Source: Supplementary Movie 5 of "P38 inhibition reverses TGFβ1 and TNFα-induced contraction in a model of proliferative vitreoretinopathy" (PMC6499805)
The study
The authors culture retinal pigment epithelial (RPE) cells from adult human donor eyes, replate them, and test how the cytokines TGFβ1 and TNFα, alone or together, affect them, as a dish model of proliferative vitreoretinopathy, an eye disease that involves RPE cells.

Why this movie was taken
It is one of two movies of cells given both cytokines; companion movies show control medium and each cytokine alone. Cells were seeded at 100,000 per well on uncoated 24-well plates, kept overnight, then given medium with 3% serum plus 10 ng/ml TGFβ1 and 10 ng/ml TNFα. Single-panel phase-contrast imaging, no fluorescent marker. The dark band at the right is probably the edge of the well, but no label says so. One frame every 30 min; the stated length is 72 h in the text and 96 h in the movie legend, while the file has 150 frames (about 75 h if none were dropped). No clock is printed. The scale bar, visible in the first frame, is 300 µm.

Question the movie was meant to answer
How do the shape, arrangement and movement of the cells change over time with both cytokines present, and does this differ by position in the field?

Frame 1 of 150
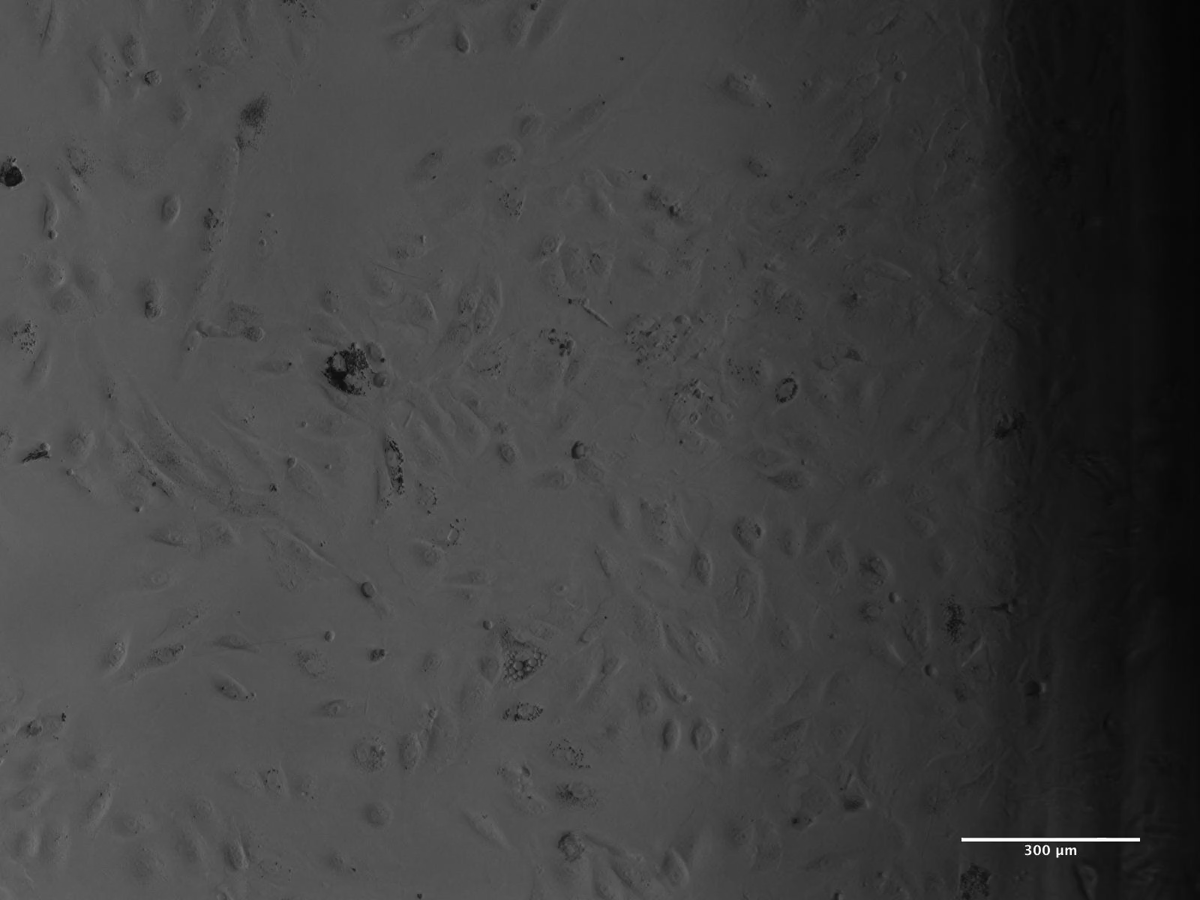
These are adult human RPE cells taken out of their normal setting. In the eye they form a pigmented, tight-junction-bound monolayer under the photoreceptors, polarised, non-dividing and stationary. Replating breaks those contacts, and each cell must then attach, spread and either rebuild an epithelium or drift toward a migratory, mesenchymal state. In other work TGFβ1 drives that drift through SMAD signalling, raising actin contractility and matrix production, while TNFα acts mainly through NF-κB to loosen junctions and promote motility. The experiment asks what the two together do to cell shape, movement and collective organisation, as a model of the contractile membranes of proliferative vitreoretinopathy.

At the start, after a night of attachment, the cells are spread but have not formed a cobblestone sheet. Most are single ovals or short spindles with bare plastic between them, and a few are long and thin, some lying side by side in a loose arc. Cells sit more densely toward the probable well edge than in the open areas farther in, so crowding already differs by position. Dark granules, probably melanin or lipofuscin, load some cells heavily and others barely; a few small round bodies may be loosely attached or dying cells. No aggregation is evident yet, and one frame cannot show movement.

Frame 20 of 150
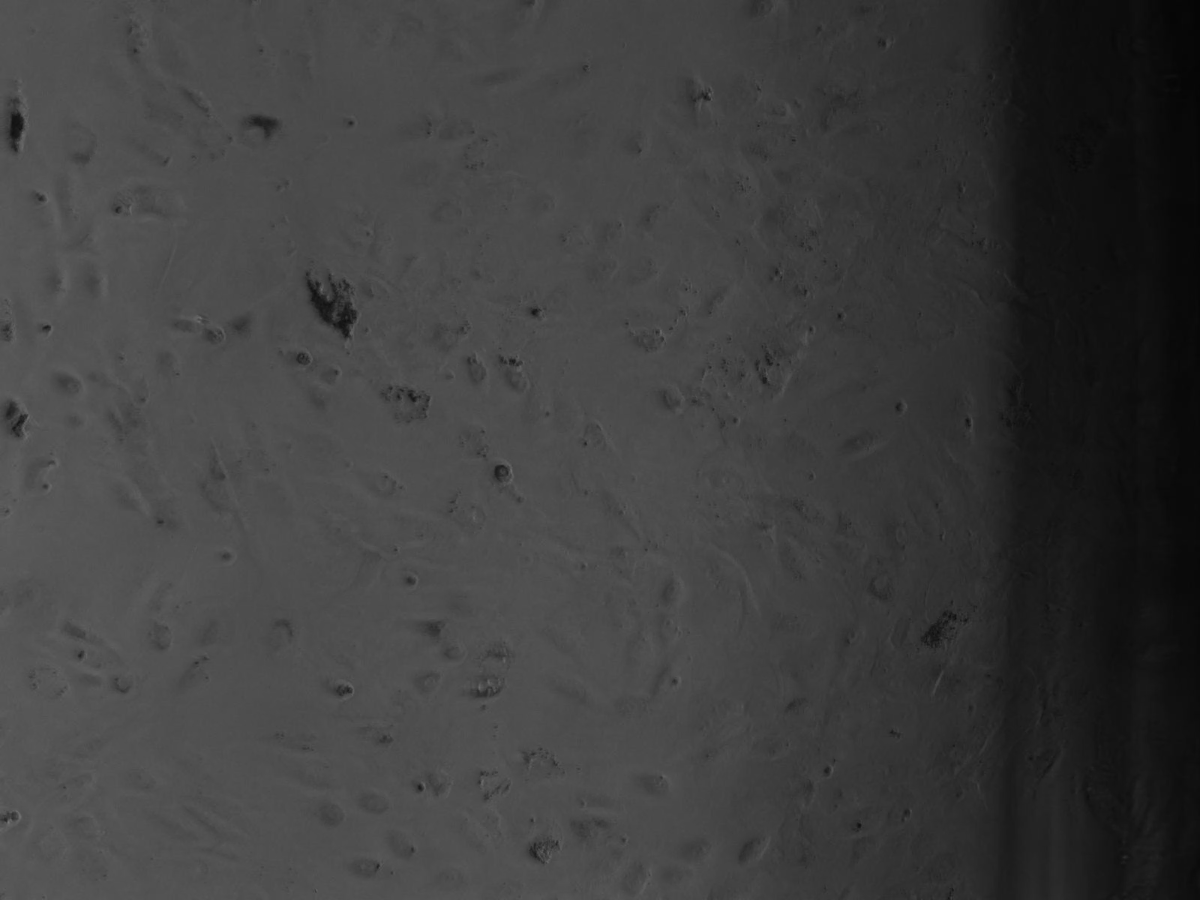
The RPE cells are moving as individuals over these roughly 9.5 hours, without pulling together. The whole field shifts together by about 25 µm in the first two hours, which is not migration, but some cells go well beyond that. Their pigment makes them traceable: the most heavily loaded body travels about 90 µm and changes from a compact clump to a slanted, ragged shape, while a nearby elongated pigmented cell covers a similar distance and becomes broader. At roughly 9 µm per hour, the pace fits adhesion turnover and actin-driven crawling.

The loose arc of long cells becomes less distinct, and a long process below one pigmented cell is lost from view within about three hours, perhaps by retraction. Many cells also look fainter, which could mean flatter spreading, though focus drift could do the same. Neither a cobblestone sheet nor clusters have formed, near the well edge or farther in. Probably SMAD and NF-κB signalling are already changing transcription, but the contractile and matrix machinery for collective remodelling is not yet built up. Cells in the companion control field also shift and spread over the same hours, so this motility cannot be credited to the cytokines.

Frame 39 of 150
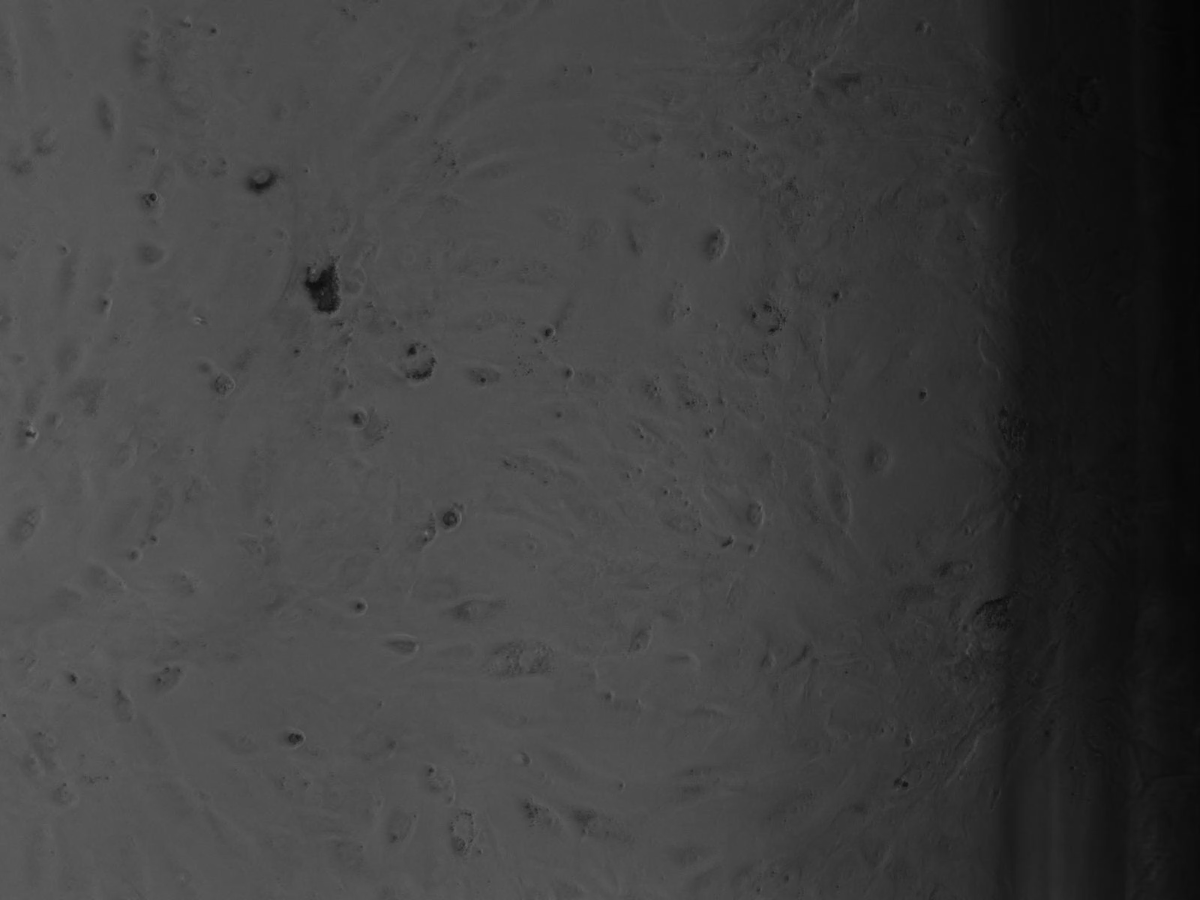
Some RPE cells are beginning to organise with their neighbours: long spindles now lie in parallel, curving streams in a fan between the middle of the field and the well edge. This is still local, because alignment across the edge band as a whole is no higher than it was ten hours in. Crowded elongated cells often align by steering along one another, and TGFβ1-driven stress fibres and matrix would probably reinforce this, but the movie cannot separate these causes. Next to the probable edge, oblique ridges look more distinct, perhaps overlapping or tensed cells, and a pigmented cell there moves toward the edge.

Motility remains uneven. The most heavily loaded body, mobile earlier, shifts only about 30 µm and becomes more compact, while its granular neighbour still travels about 70 µm as its pigment gathers into a partial ring around a clearer centre, probably the nucleus. Such compaction could mean rounding or retraction, without showing death. Cells are aligning in places, but no discrete aggregates or cobblestone sheet have formed.

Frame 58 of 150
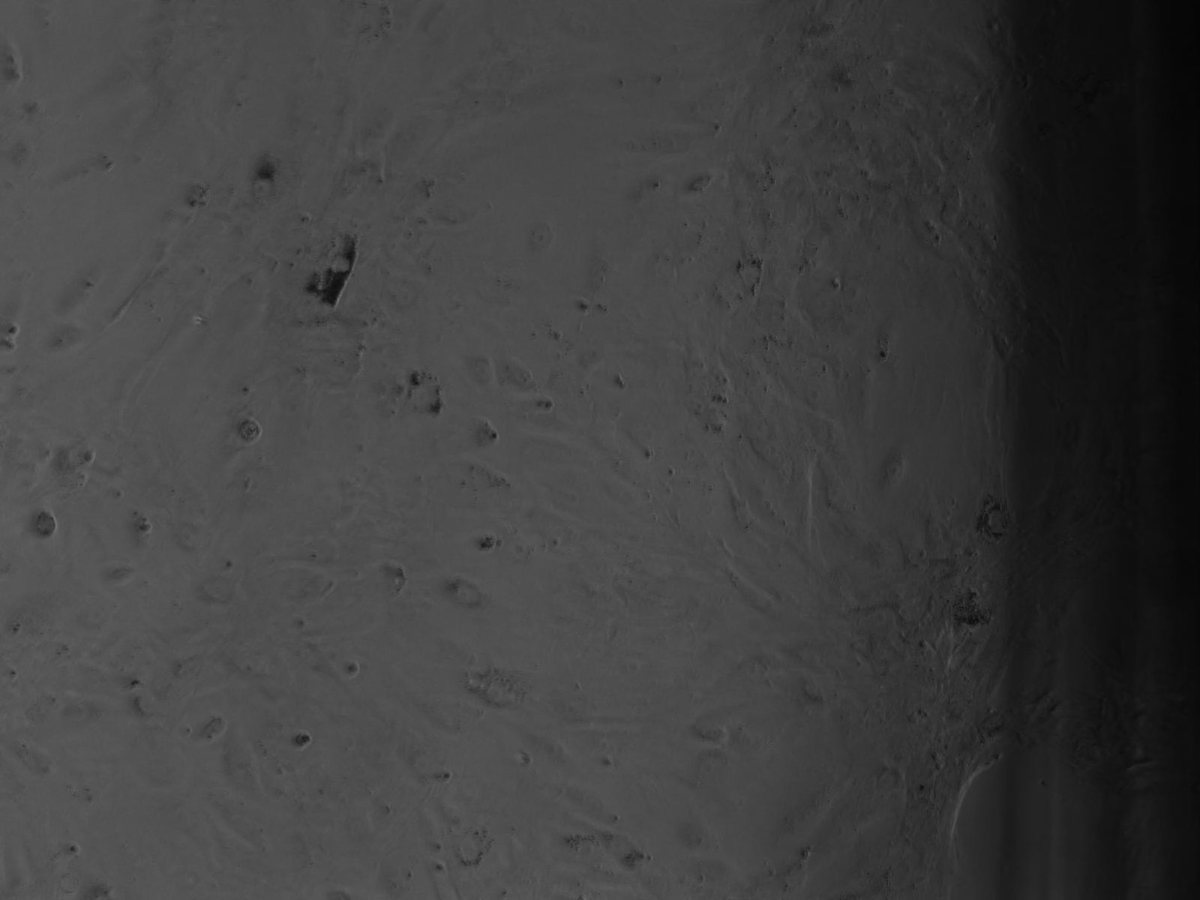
The RPE cells near the probable well edge are starting to act as a mechanically linked layer, and position in the field now matters. The edge band becomes more densely ridged and granular, as if cells are piling up or pulling on one another. At its lower end, a smooth curved margin appears about 25 h in and persists, enclosing a clear area against the edge. A free cell margin under tension takes this shape, so the layer is probably pulling away between anchor points, although a broad, thin lamella could look similar. Actomyosin contraction, with TGFβ1-induced matrix linking the cells, would explain it, but neither is seen directly.

Farther in, the cells remain flat and spread, and oblique streaks strengthen beside the most heavily pigmented body. That body stays in place while its compact mass opens out along a straight border, suggesting stretching or pulling by neighbours; its earlier compaction was therefore temporary. No discrete aggregate has separated yet.

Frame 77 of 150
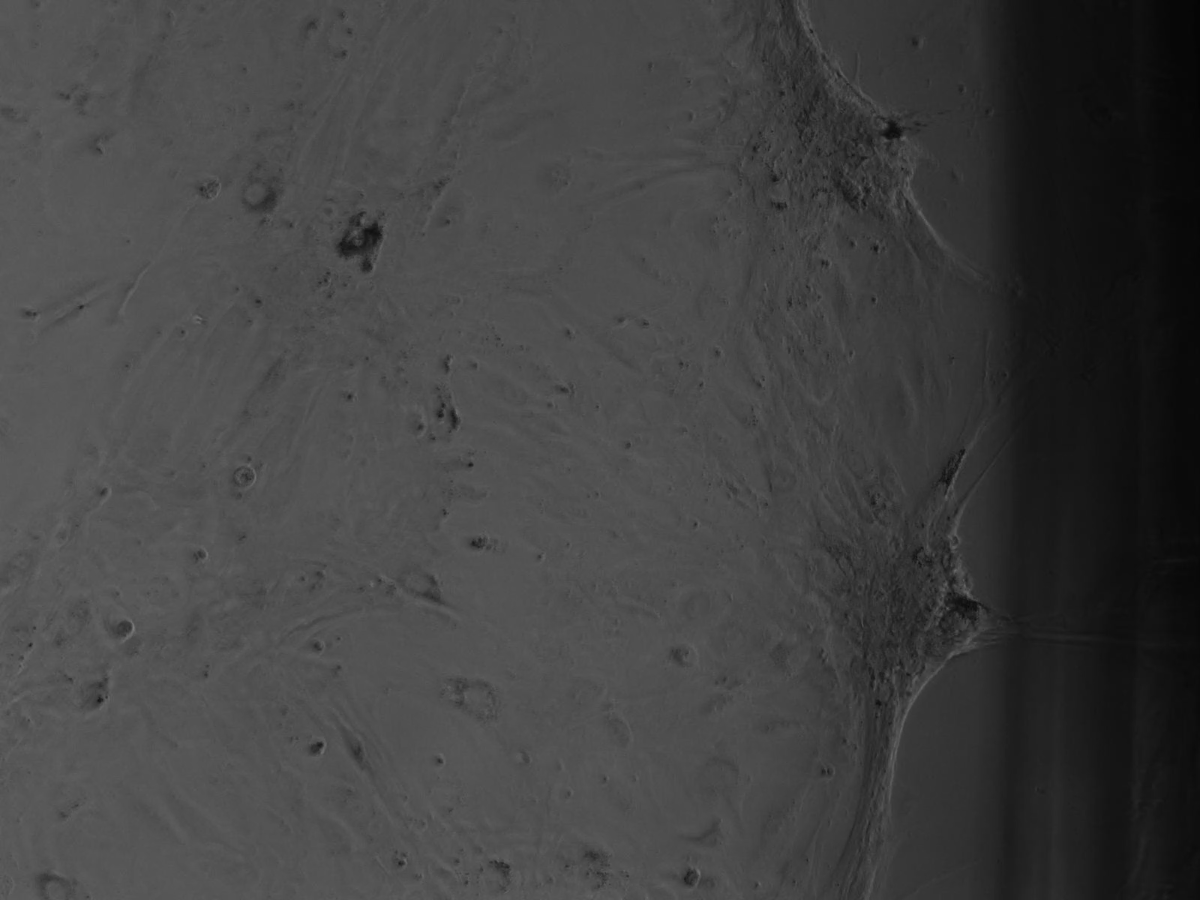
The RPE layer is now contracting away from the probable well edge and gathering into two dense, granular clusters. A second free margin snaps open above the first between 29.5 and 30 h, and the lower one retreats most clearly between about 33 and 35 h, leaving bare plastic. This retreat makes the earlier alternative of a thin lamella unlikely. From about 37 to 38 h the upper cluster also lets go along its edge side, clearing the plastic beside it up to the field boundary. The margins bow inward between the clusters, while fine strands still tether them toward the edge, as expected when tension concentrates at the remaining anchor points. Below the lower cluster, cells or matrix align into a taut, cable-like bundle.

Probably actomyosin tension, carried through cell contacts and matrix, has overcome adhesion; weakened attachment could contribute. Convergence explains the rapid crowding better than division would. In other work, an RPE line given TNFα and TGFβ2 forms actin stress fibres and gathers into contractile foci (PMC5515442).

Farther in, the cells remain flat and attached, but longer parallel streaks form, some running toward the upper cluster, so tension may be spreading inward. The heavily pigmented body compacts again but also shifts about 75 µm, partly toward the edge, so inner cells are still moving or being drawn.

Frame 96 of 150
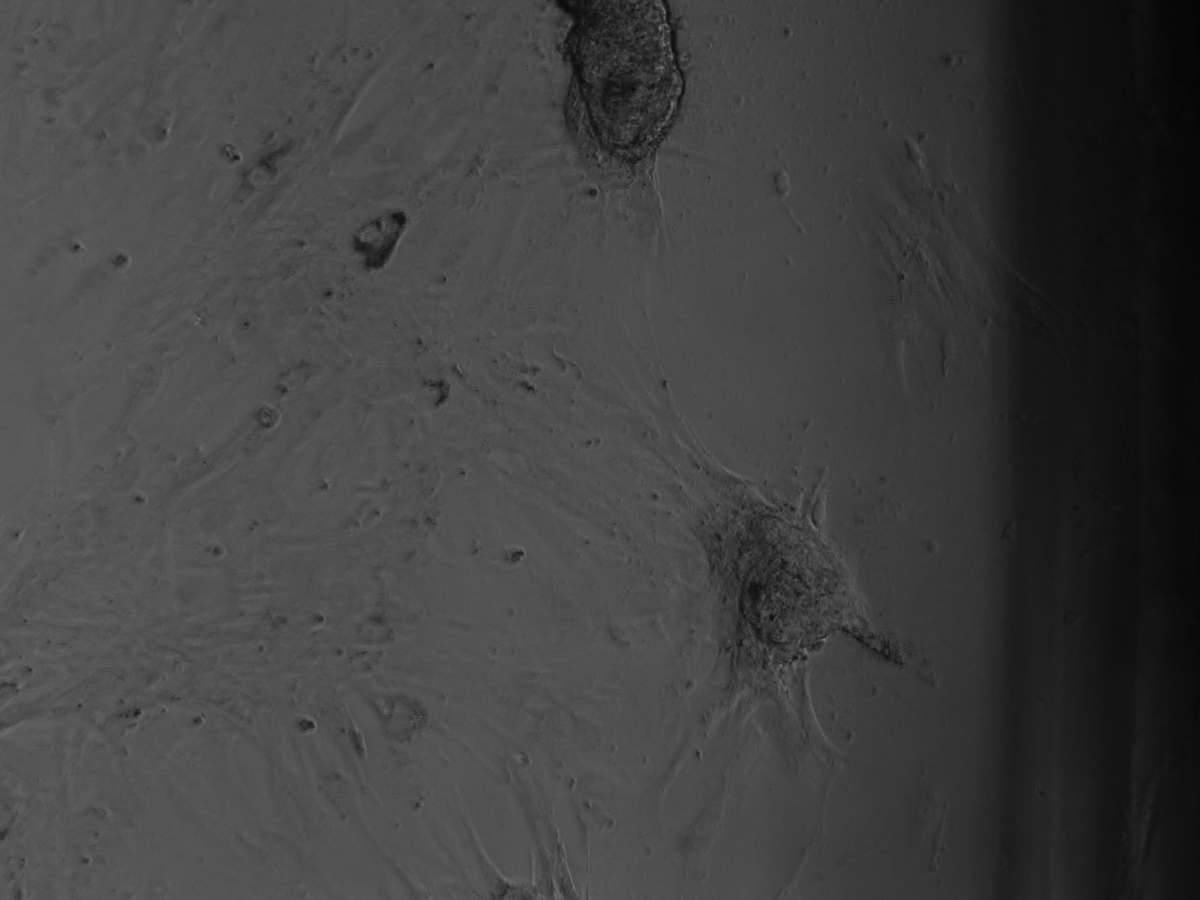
The two edge clusters are becoming separate, compact aggregates as the tissue linking them fails under tension. From about 39 h the cells between them are drawn into a narrowing bundle. The cable below the lower cluster lets go between about 41 and 43 h. By 44.5 h a hole has opened beside the bundle, which thins to a single strand by 46 h and is no longer continuous at 47.5 h.

The upper cluster moves inward in steps, with an abrupt jump between 44.5 and 46 h as its edge-side links give way, leaving a flat patch of cells behind. Such recoil suggests stored tension pulling inward, probably actomyosin acting through contacts and matrix. The cluster then condenses behind a sharp, smooth boundary, while the lower one rounds up but keeps radial anchors.

Farther in, cells stay spread, with streams converging on the lower cluster. The heavily pigmented body barely moves, and another dense mass with taut strands enters at the lower field boundary.

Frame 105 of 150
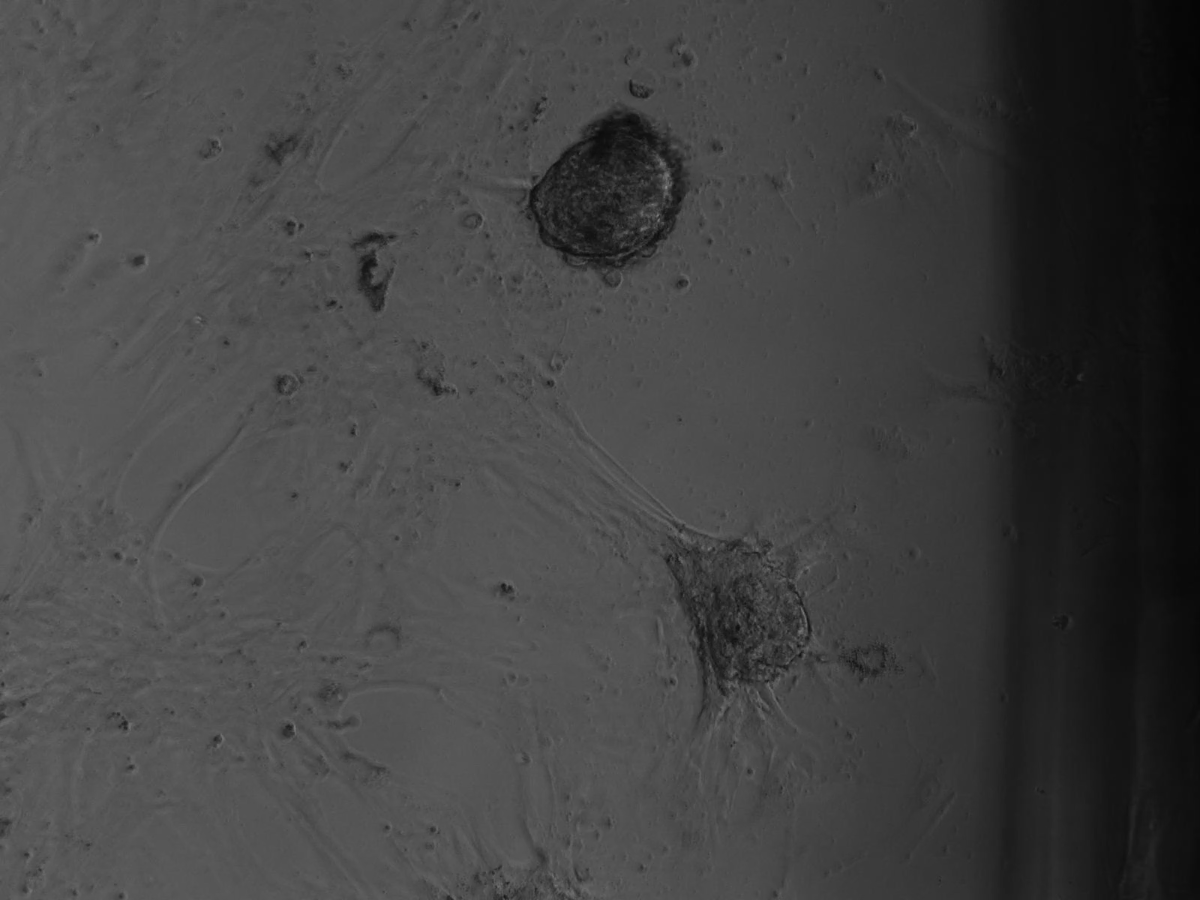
The upper RPE aggregate loses most of its anchorage and rounds into a spheroid-like mass. It still has splayed processes at 49 h, but by 50 h these are gone and it has jumped fully into view, probably because links beyond the field failed and the remaining anchors pulled it. It then slows, keeping a short tether on its inner side. Rounded cells or blebs border it and small bodies lie nearby; shedding or death is possible, but neither is established.

The lower aggregate remains tensioned: it shifts inward and its inner face straightens where cables join the cell stream, while a small cell group stays behind toward the edge. The flat patch left near the edge retracts into a clump against it between 51 and 52 h.

Contraction is no longer confined to the edge. Farther in, a faint curved margin seen from about 48 h encloses a clear area by 50 h, and a second gap opens by about 51 h beside cells that have just rounded up. Both resemble the first edge gaps, so the inner layer is probably starting the same failure later. The heavily pigmented body narrows and shifts about 50 µm along the layer, roughly the pace of the early crawling, so it may be migrating or dragged by the loosening sheet.

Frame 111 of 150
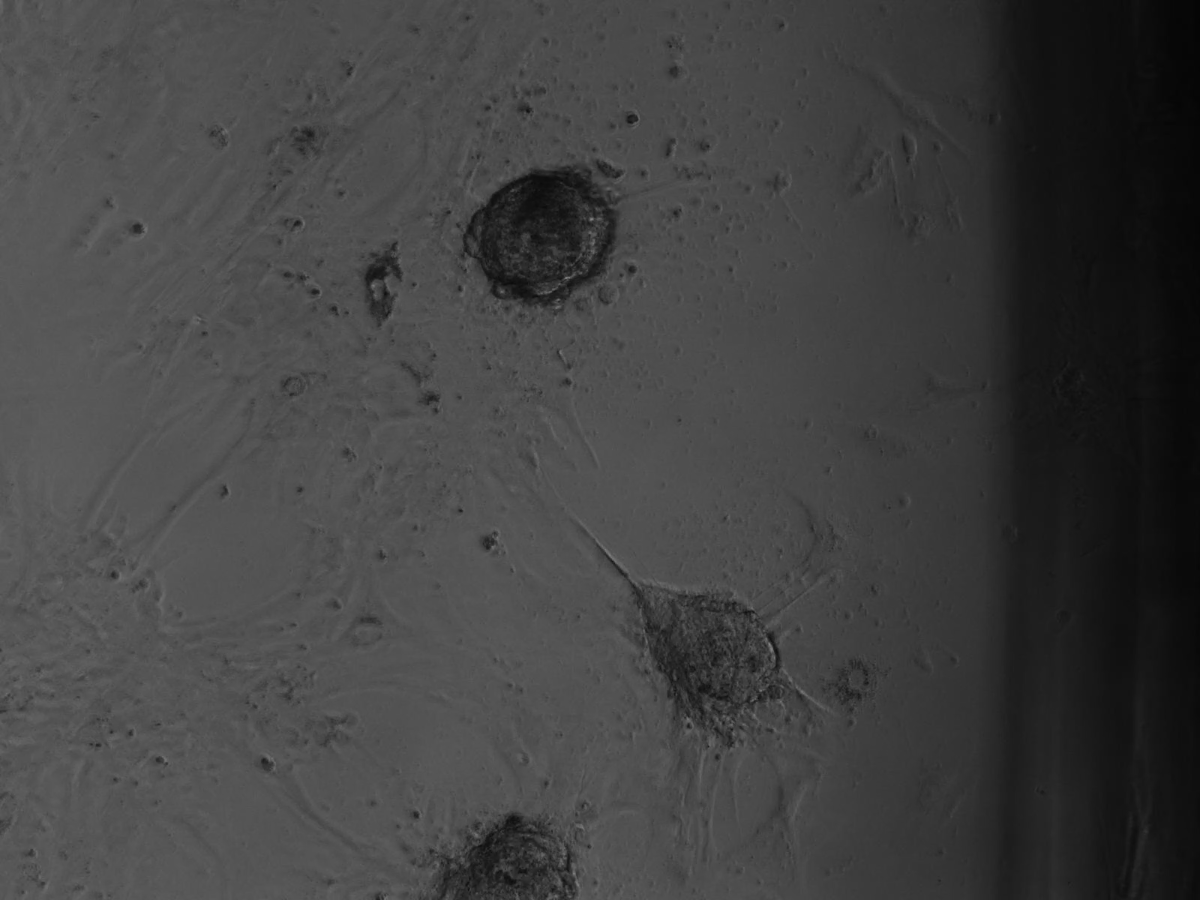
The two edge aggregates keep condensing while their inward links unload and fail, and between 52 and 55 h anchorage decides how each one moves. The upper spheroid travels inward, fastest between 53 and 53.5 h at about 50 µm in that half hour, as its short inner tether disappears into its outline. It ends slightly smaller and darker, though not yet rounder, so the tether was probably hauling it in as actomyosin tension compacted the mass. A fixed mark on the plastic stays put, which rules out stage drift; the heavily pigmented body shifts only about 30 µm.

The lower aggregate's broad inner cable loses strands, mostly after 54 h, until one taut thread remains, drawing its corner into a point. It shifts inward and toward the third aggregate, which is moving into the field, so its remaining anchors there probably now outpull the cable.

A few cells left near the edge elongate across bare plastic, showing that they remain able to spread once uncoupled, whereas the clump against the edge largely disappears from view, by detachment or re-spreading. Farther in, the cleared areas change shape without forming an aggregate, so failure there is slower than at the edge.

